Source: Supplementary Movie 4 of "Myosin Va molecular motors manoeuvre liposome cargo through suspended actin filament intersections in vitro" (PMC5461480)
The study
The authors reconstitute cargo transport in vitro, without cells. Fluid lipid vesicles (liposomes, about 350 nm across, about 10 myosin Va motors each) move along purified chicken skeletal actin filaments with 1 mM ATP. The authors study crossings of filaments suspended in 3D or lying flat on glass.

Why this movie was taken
It is an example from the flat (2D) assay, in which two actin populations, labelled with TRITC- or FITC-phalloidin, were added one after the other (TRITC first, so underneath) and stuck to the glass. Red and green lines are actin filaments; the blue-cyan spots are presumably DiO-labelled liposomes. The caption's colours (yellow cargo, actin coloured by height) do not match these frames, so which displayed colour is which label, and which filament is on top, is unsure. Epifluorescence, 100 ms exposures; playback 4x real time; no clock. Single panel. Scale bar 500 nm according to the caption.

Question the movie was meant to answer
How does a liposome carried by myosin Va behave around a crossing of two actin filaments on glass, and where does it go over time?

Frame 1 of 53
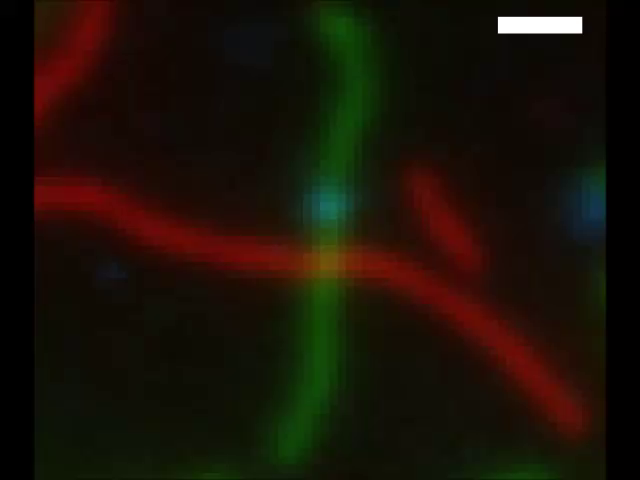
The system is a stripped-down version of intracellular cargo transport: a fluid lipid vesicle, about ten myosin Va motors and actin tracks stuck to glass. Each myosin Va is a two-headed motor known to walk hand over hand in roughly 36 nm steps, spending ATP to move toward the filament's barbed end. The motors can diffuse in the fluid membrane, so those facing the track can engage while others remain free to catch a second filament.

One liposome sits on a long filament, its centre about 340 nm from where a differently labelled filament crosses, going by the caption's scale bar. That is about one liposome diameter, so its leading motors are probably close to reaching the second track but most likely still bound only to the first. A single frame cannot show whether it is walking, or in which direction, because filament polarity is unmarked. The overlapping labels locate the crossing but not which actin lies on top.

If the liposome walks toward the crossing, motors on both filaments could pull against each other. It might then go straight, turn, stall or detach, and an underlying or overlying filament could act as an alternative track or as an obstacle.

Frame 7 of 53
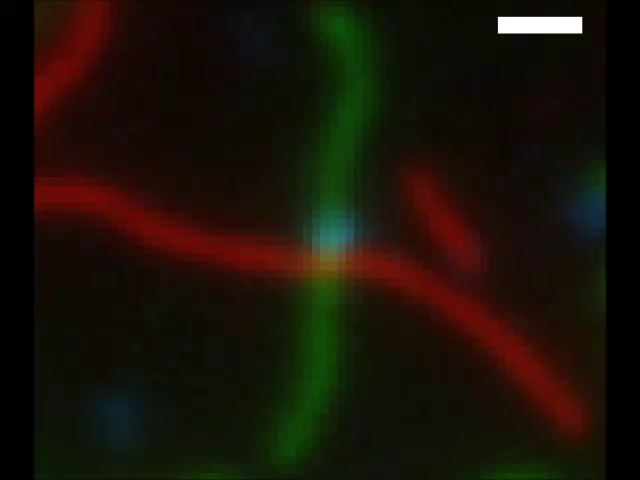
The liposome is walking, carried by its myosin Va team along the first filament to the edge of the crossing. Its centre advances about 175 nm in one direction, roughly five 36 nm motor steps, while both actin tracks stay put. Little of this movement comes in the first frames and more toward the end. Such directed movement along the filament argues against free diffusion and, since myosin Va walks toward barbed ends, implies that this filament's barbed end lies beyond the crossing.

The centre is now about 165 nm from the intersection, close to one vesicle radius, so the leading membrane should be meeting the second filament. Motors there can probably reach it, but engagement is not visible. The slight sideways shift, a few tens of nanometres, could reflect a first pull from the second track, or simply the vesicle rolling or swaying on its tethers. It has not yet turned, stalled or crossed.

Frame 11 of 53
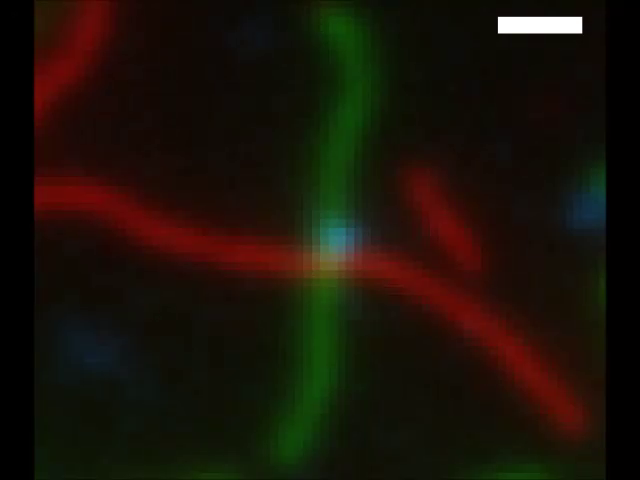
The liposome has slowed sharply at the edge of the crossing. Its centre holds still for about 0.2 s, if frames are 100 ms apart, then makes one shift of roughly 45 nm and holds again. The net gain is about 35 nm forward along the first filament and some 20 nm sideways, leaving it about 145-150 nm from the intersection. At the pace of its approach it should have advanced roughly another 100 nm. It now sits about 60 nm to one side of its track, toward one arm of the second filament.

The myosin Va team evidently still holds the vesicle, because it stays put while faint spots off the actin, probably unbound liposomes drifting through focus, appear and vanish between frames. The slowing begins about one vesicle radius from the second filament, where membrane and actin should meet. Motors engaged on both tracks may be pulling in different directions with neither team winning. Alternatively, the second filament may simply block the vesicle, particularly if it lies on top. Slowing alone fits both explanations; the lean toward one arm weakly favours a pull from it.

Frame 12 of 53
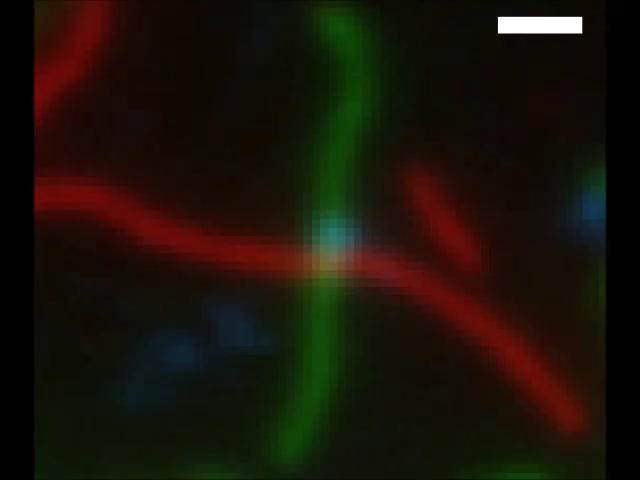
The liposome is still stalled at the edge of the crossing, held by its myosin Va motors. Its centre moves only about 10 nm, far less than one motor step, and stays about 140 nm from the intersection. It keeps most of its sideways lean of roughly 50 nm toward one arm of the second filament. The persistent lean could be a sustained pull from motors on that filament, or a vesicle resting to one side of an obstacle; tug-of-war and steric blocking both remain possible.

Faint liposome signal away from the actin rearranges by about half a micrometre in the same interval, into two or three separate patches. Unbound vesicles of this size are expected to diffuse several hundred nanometres in 100 ms, so these are probably free liposomes passing near focus. By contrast, the stalled vesicle barely moves, which shows that it is still tethered to actin, though not to which filament.

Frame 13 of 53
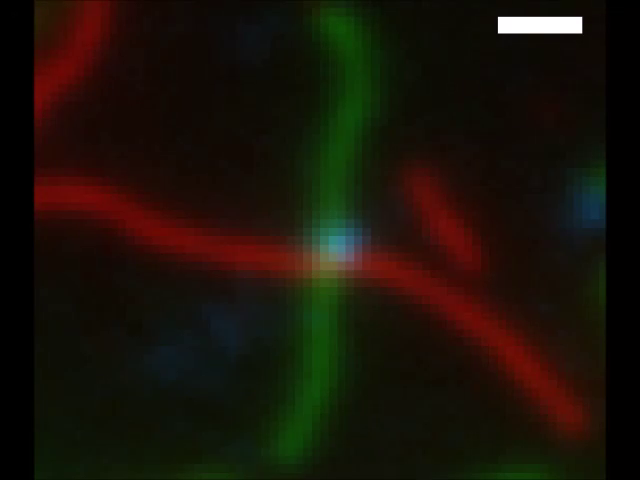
The liposome edges a little deeper into the corner between the two tracks: its centre moves about 30 nm, mostly forward along the first filament and partly toward the same arm of the second filament it already leaned to. It now lies roughly 125 nm from the intersection, less than one vesicle radius, so its membrane probably overlaps the second filament.

The shift is no more than one motor step. It could be a single step of the team, or the vesicle resettling on its tethers after one motor let go. The sideways lean, now about 65 nm, has lasted since the liposome reached the crossing, which makes a pull from motors on the second filament plausible. A vesicle deflected while pressing against an obstructing filament could sit the same way. One frame does not establish a turn.

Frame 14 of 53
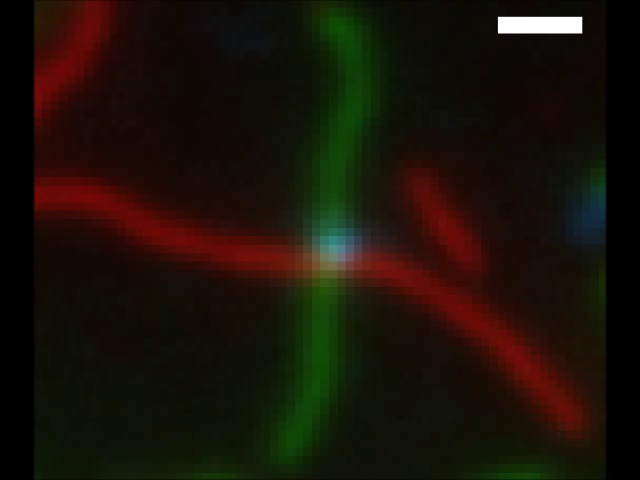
The liposome remains held at the crossing and edges slightly closer to it, without turning or passing through. Its centre moves only about 13 nm, less than one myosin Va step. It keeps the forward gain from the last frame, while the sideways lean eases by about 10 nm, so that lean has not developed into a turn.

The centre now lies roughly 110 nm from the intersection, well within one vesicle radius. The vesicle therefore overlaps both tracks in projection, and motors diffusing in its fluid membrane can probably reach either one. Slow creep with a sideways lean fits a nearly balanced tug-of-war, but also fits a vesicle squeezing against an obstructing filament.

The faint patches away from the actin have vanished, supporting the reading that they were unbound liposomes. Weak new signal fringing the held vesicle is probably another one passing; it does not persist long enough yet to call it binding.

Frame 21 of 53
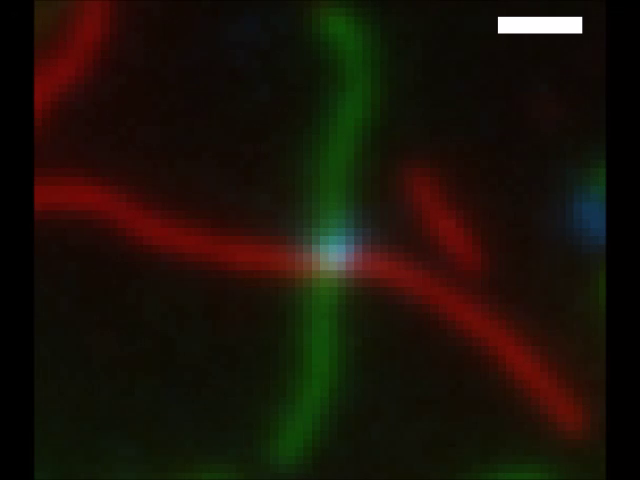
The liposome stays held at the crossing for this whole interval, neither turning, passing straight through nor detaching. Its centre remains about 90-110 nm from the intersection, edging only some 20 nm closer, and its shifts of 10-20 nm partly reverse from frame to frame, so the slow creep has almost stopped. At its approach pace it would have moved roughly 200 nm, enough to clear the intersection. Its lean of 50-65 nm toward one arm of the second filament persists throughout.

With 1 mM ATP, the motors are unlikely to be starved of fuel, so the pause probably reflects opposing load. Motors bound to both tracks could be in a near-balanced tug-of-war, ending only when motor detachment and rebinding tip the balance. The steady lean suits a sustained pull along that arm, but an obstructing filament that pushes the vesicle aside remains possible.

A second liposome beside another filament at the field edge also stays put, a reminder that stalling alone does not prove tug-of-war. The faint signal around the held vesicle flickers without settling, so no stable second cargo has joined it.

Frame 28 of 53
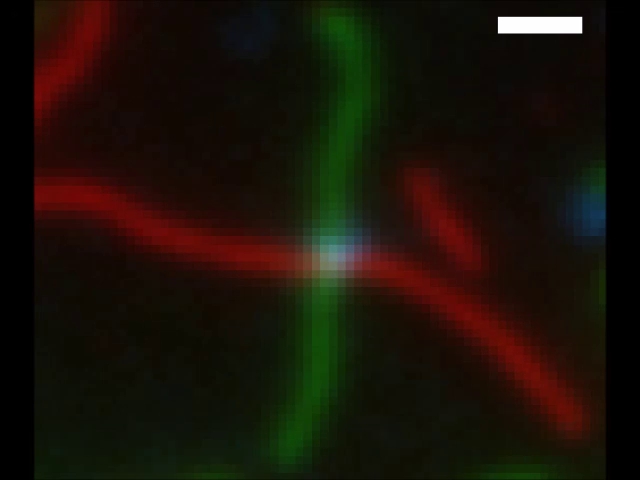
The liposome is still held at the crossing, with almost no progress along its own filament and none along the other. Its centre stays roughly 85-100 nm from the intersection, gaining perhaps 10-20 nm, and fluctuates by only about 5-10 nm while keeping its lean of 50-65 nm toward the same arm. So steady a position suggests several tethers under tension rather than a vesicle swinging on one.

If frames are 100 ms apart, the pause has now lasted about two seconds. Unloaded single myosin Va motors let go of actin about once a second (rates fitted in PMC7211485), so the vesicle is probably held by several motors, with some rebinding as others detach. In a tug-of-war, that turnover has not yet tipped the balance toward one track.

In the study's companion movie of this same crossing, another liposome arriving along the same filament turned onto the arm this one leans to, so motors can walk that way. This favours a pull from the second filament, although an obstructing filament would also hold the vesicle here.

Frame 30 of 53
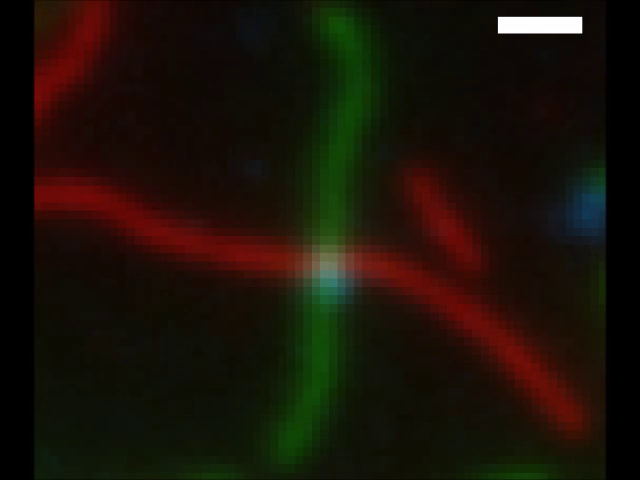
The stall breaks abruptly: the liposome jumps past the second filament and is now on the far side of the crossing, still on the filament it arrived on. It stays in the near corner until the last step, when its centre jumps about 135 nm, ending roughly 75 nm beyond the intersection. Its sideways lean toward the arm of the second filament drops by about half in the same step.

If frames are 100 ms apart, that is at least 1.3 µm/s, more than twice the roughly 500 nm/s of unloaded myosin Va (PMC7211485), so ordinary stepping alone is unlikely. Probably one or more strained motors on the second filament released, letting the vesicle recoil forward toward the motors still attached ahead; the simultaneous loss of lean fits this. Squeezing suddenly past an obstructing filament would look similar. A brief full detachment and rebinding is also possible, but landing on the same track so close to the crossing favours a retained tether.

The lean therefore did not become a turn. The membrane still overlaps the second filament, so the vesicle could yet be pulled back; sustained travel along its own track would be needed to call it a straight passage.

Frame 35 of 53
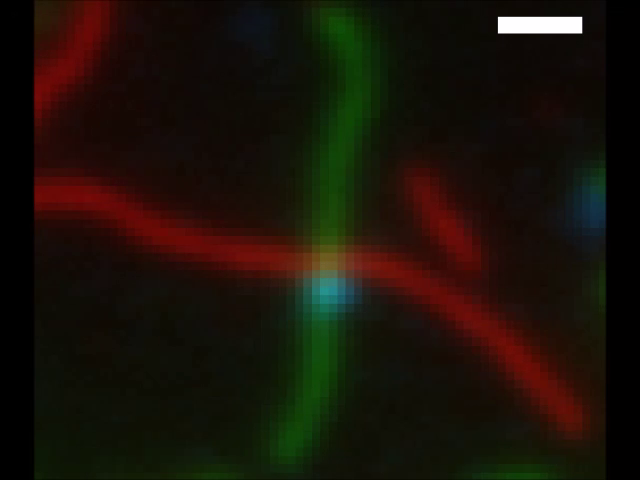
The liposome is now leaving the crossing along its original filament: it follows its jump with a slow advance straight on and does not fall back. Its centre creeps outward in small forward shifts of 10-30 nm until it lies roughly 175 nm beyond the intersection. The gain is nearly 100 nm, two or three motor steps, and all in one direction, unlike the partly reversing shifts during the stall.

This favours myosin Va motors walking on the same track as before, whose barbed end should lie in this direction. If frames are 100 ms apart, the pace is about 190 nm/s, slower than the approach and than these motors usually walk unloaded. The sideways lean toward the same arm of the second filament returns to 40-50 nm early in the interval before easing again. A motor may therefore still be dragging on the second filament, which the trailing membrane can just reach. Slow relaxation of a tethered vesicle is less likely but not excluded; escape beyond one vesicle radius would settle it.

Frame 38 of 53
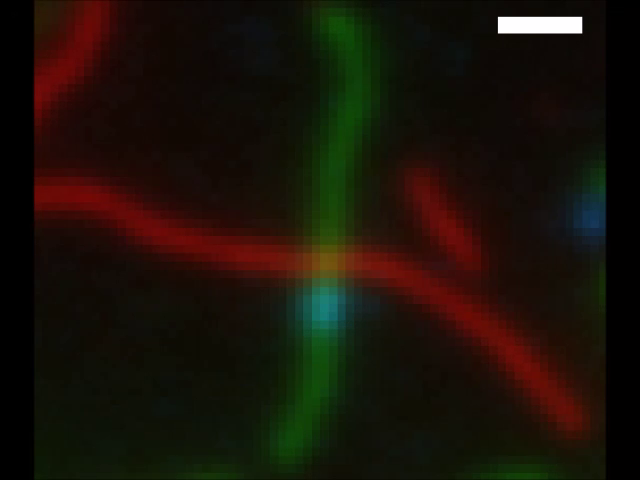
The liposome is passing straight through: its myosin Va motors carry it away from the crossing along the filament it arrived on. Its centre advances about 95 nm without reversing, slowly at first and most in the last step, reaching roughly 270 nm beyond the intersection. Its sideways lean toward the arm of the second filament shrinks to about 20 nm, so it settles nearly over its own track.

The centre is now well past one vesicle radius, the test I set last time, so slow relaxation on a tether to the second filament is now unlikely. If frames are 100 ms apart, the average of about 320 nm/s matches the approach and exceeds the creep of the last interval. Probably the last drag from the second filament has been lost, although an extended motor might still just span the gap.

The fading lean and recovering speed fit a vesicle released from a tug-of-war, but getting clear of an obstacle would look much the same, so engagement with the second filament is not proven.

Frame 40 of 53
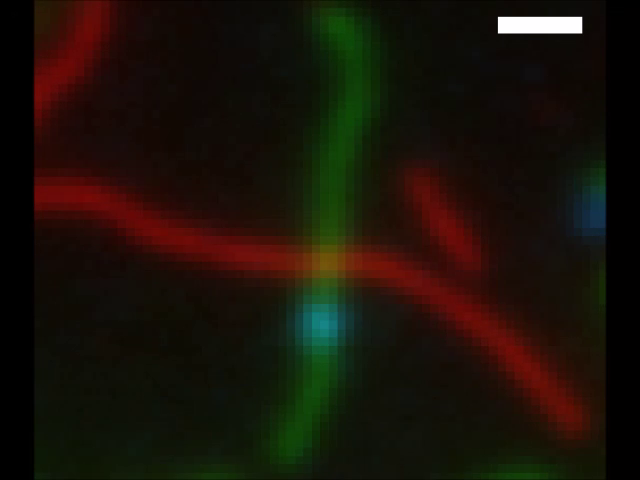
The liposome has completed a straight passage: its myosin Va motors keep carrying it outward along its original filament, with no return toward the crossing. Its centre advances about 95 nm, roughly three motor steps, most of it in the first half of the interval, reaching about 365 nm beyond the intersection. It now rides nearly centred on its track, the lean toward the second filament gone.

That is about one vesicle diameter, which leaves a gap of nearly 200 nm between the trailing membrane and the second filament. A stretched motor is unlikely to span that, so I can now largely drop the remaining tether from my last note. If frames are 100 ms apart, the average is about 480 nm/s, close to the roughly 500 nm/s of unloaded myosin Va (PMC7211485), although two steps are too few to show real acceleration. This fits a team pulling on one track alone, with the barbed end ahead. It does not settle whether tug-of-war or obstruction caused the stall.

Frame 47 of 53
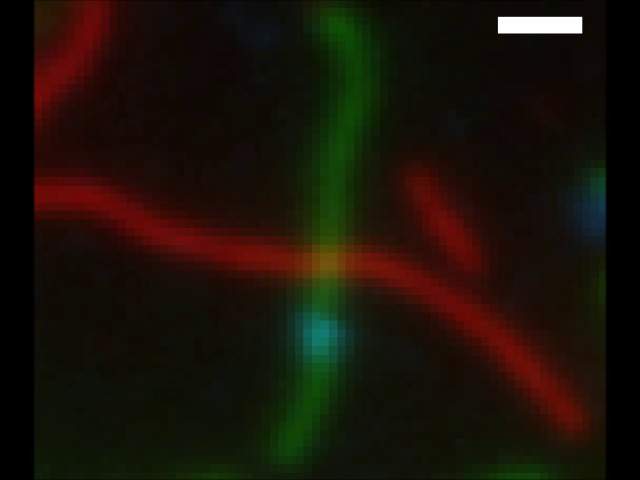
The liposome stays on its original filament but has nearly stopped, well clear of the crossing. It creeps about 20 nm over the first two frames, advances about 55 nm in one step, roughly one or two 36 nm motor steps, then pauses again, ending about 435 nm beyond the intersection.

If frames are 100 ms apart, the average is only about 100 nm/s, so my last note was too quick to infer a smoothly pulling, lightly loaded team. The gap to the second filament is now about 250 nm, too far for a myosin Va to span, so drag from that track is an unlikely cause. Motors hindering one another, a local defect in the track, or part of the vesicle sticking to the glass could each slow it.

The slow creep just after the jump therefore need not have been drag from the second filament either. The vesicle does not return or diffuse away, so motors probably still hold it, and the straight passage stands.

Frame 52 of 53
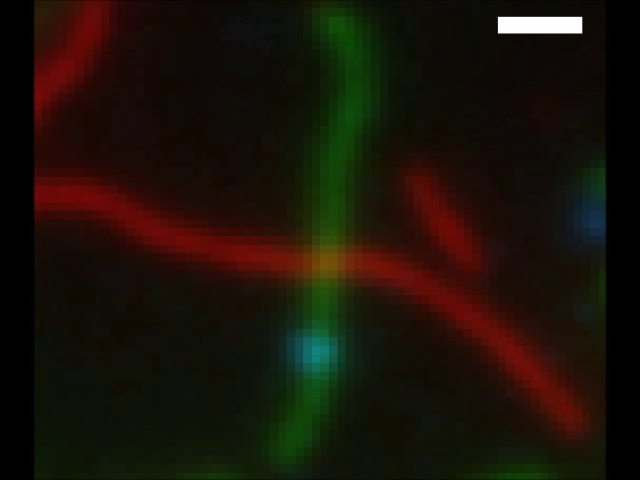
The liposome walks again, carried by its myosin Va motors farther out along its original filament, so the halt in my last note was a pause rather than an arrest. Its centre gains about 100 nm, roughly three motor steps, in fairly even forward shifts of 10-30 nm that never reverse, and it ends about 540 nm beyond the intersection. It stays with the actin where the filament starts to bend. It also moves 30-40 nm to the other side of its track from the one it leaned to at the crossing, perhaps by using binding sites around the filament or by rolling on its tethers.

If frames are 100 ms apart, the pace is about 200 nm/s, still below the approach, though no other actin is in reach. Permanent sticking to the glass is now unlikely. Transient contact with the surface, or motors hindering one another as they bind and release, could still slow it.

The continued one-way travel strengthens the case for a straight passage and puts the barbed end ahead. It still does not tell whether tug-of-war or obstruction caused the long stall.

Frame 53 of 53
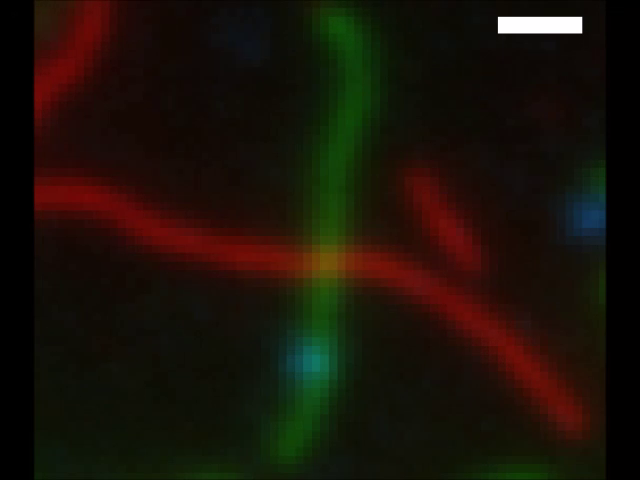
The liposome takes one more stride outward along its original filament, so its myosin Va team is still walking when the movie ends. Its centre moves about 65 nm, roughly two motor steps, to about 600 nm beyond the crossing, following the actin into its bend while sitting some 60 nm to the side of it. If frames are 100 ms apart, that is above the motors' usual top speed, so some of it may be the vesicle rocking on its tethers. Travel since the crossing has been stop-and-go rather than steadily slowed.

Over the whole movie, the liposome walked to the crossing, was held for about two seconds, jumped abruptly past the second filament and continued straight on the first. That filament's barbed end probably lies ahead, and over half a micrometre of visible track remains. The long hold with a lean toward one arm is consistent with a tug-of-war won by motors on the original track. Obstruction is not excluded, because neither motors nor filament heights are visible.

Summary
Myosin Va motors anchored in the liposome's fluid membrane walk on actin using ATP. They can diffuse within the membrane, so a new filament may recruit some of them. Here the liposome goes straight through: frames 1, 40 and 53 show it on the same filament, before and then beyond the crossing.

Assuming 100 ms per frame, the liposome walked about 175 nm to the crossing in 0.6 s (about 300 nm/s). It then stayed at the near side for roughly 2 s, until about 2.9 s. It did not stop entirely: it crept about 100 nm closer to the other filament, more and more slowly, with a steady lean of 50-65 nm toward one arm of that filament. An abrupt jump of about 135 nm, too fast for ordinary stepping, carried it past, probably when strained motors or a steric block gave way. It then walked on in stop-and-go fashion, averaging about 230 nm/s, and ended about 600 nm beyond the crossing at 5.2 s. Its track's barbed end therefore probably lies ahead.

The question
The movie answers where the liposome goes clearly, and why only partly. The liposome approaches on one filament (frame 1), pauses at the crossing (frames 13 and 28), then continues on the same, identically labelled filament (frames 40 and 53). It does not turn, detach for good or reverse. The jump around frame 30 marks the release.

Supplementary Movie 3 shows the same crossing with the other outcome. There another liposome arrives along the same filament from the same side, is held for several seconds, and turns onto the very arm toward which this one leans. Motors can therefore engage the second filament and walk along that arm, so one junction and one polarity can give either outcome. This favours a tug-of-war that the original-track motors won here. An obstructing filament is not excluded: motor attachments and filament heights are not visible, and two liposomes cannot give outcome frequencies.

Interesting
First, the liposome leans to one side of its track at the crossing (frames 13 and 28), is nearly centred in frame 40, and lies on the other side in frame 53. The lean at the crossing points along the direction motors walk on the second filament, so it may be a pull. The later switch of side, far from that filament, may be a change of binding sites around the actin or rolling on flexible tethers. Side switching is fairly clear, since the actin stays fixed; rotation is a guess. Asymmetrically marked liposomes tracked in 3D would test it.

Second, release comes as a jump rather than a gradual acceleration, and the sideways lean halves in the same step. This suggests elastic strain stored in motors or membrane. I am confident of the jump and unsure of its cause. Faster imaging with an optical trap, with motor number varied, could separate recoil from brief detachment and rebinding.

Third, a liposome beside actin at the field edge makes no net progress throughout, while its neighbour walks. It may be stuck to glass, or held by inactive or opposed motors. The difference is clear and its cause unknown. Motor-free liposomes, better surface blocking and labelled motors would distinguish these possibilities.

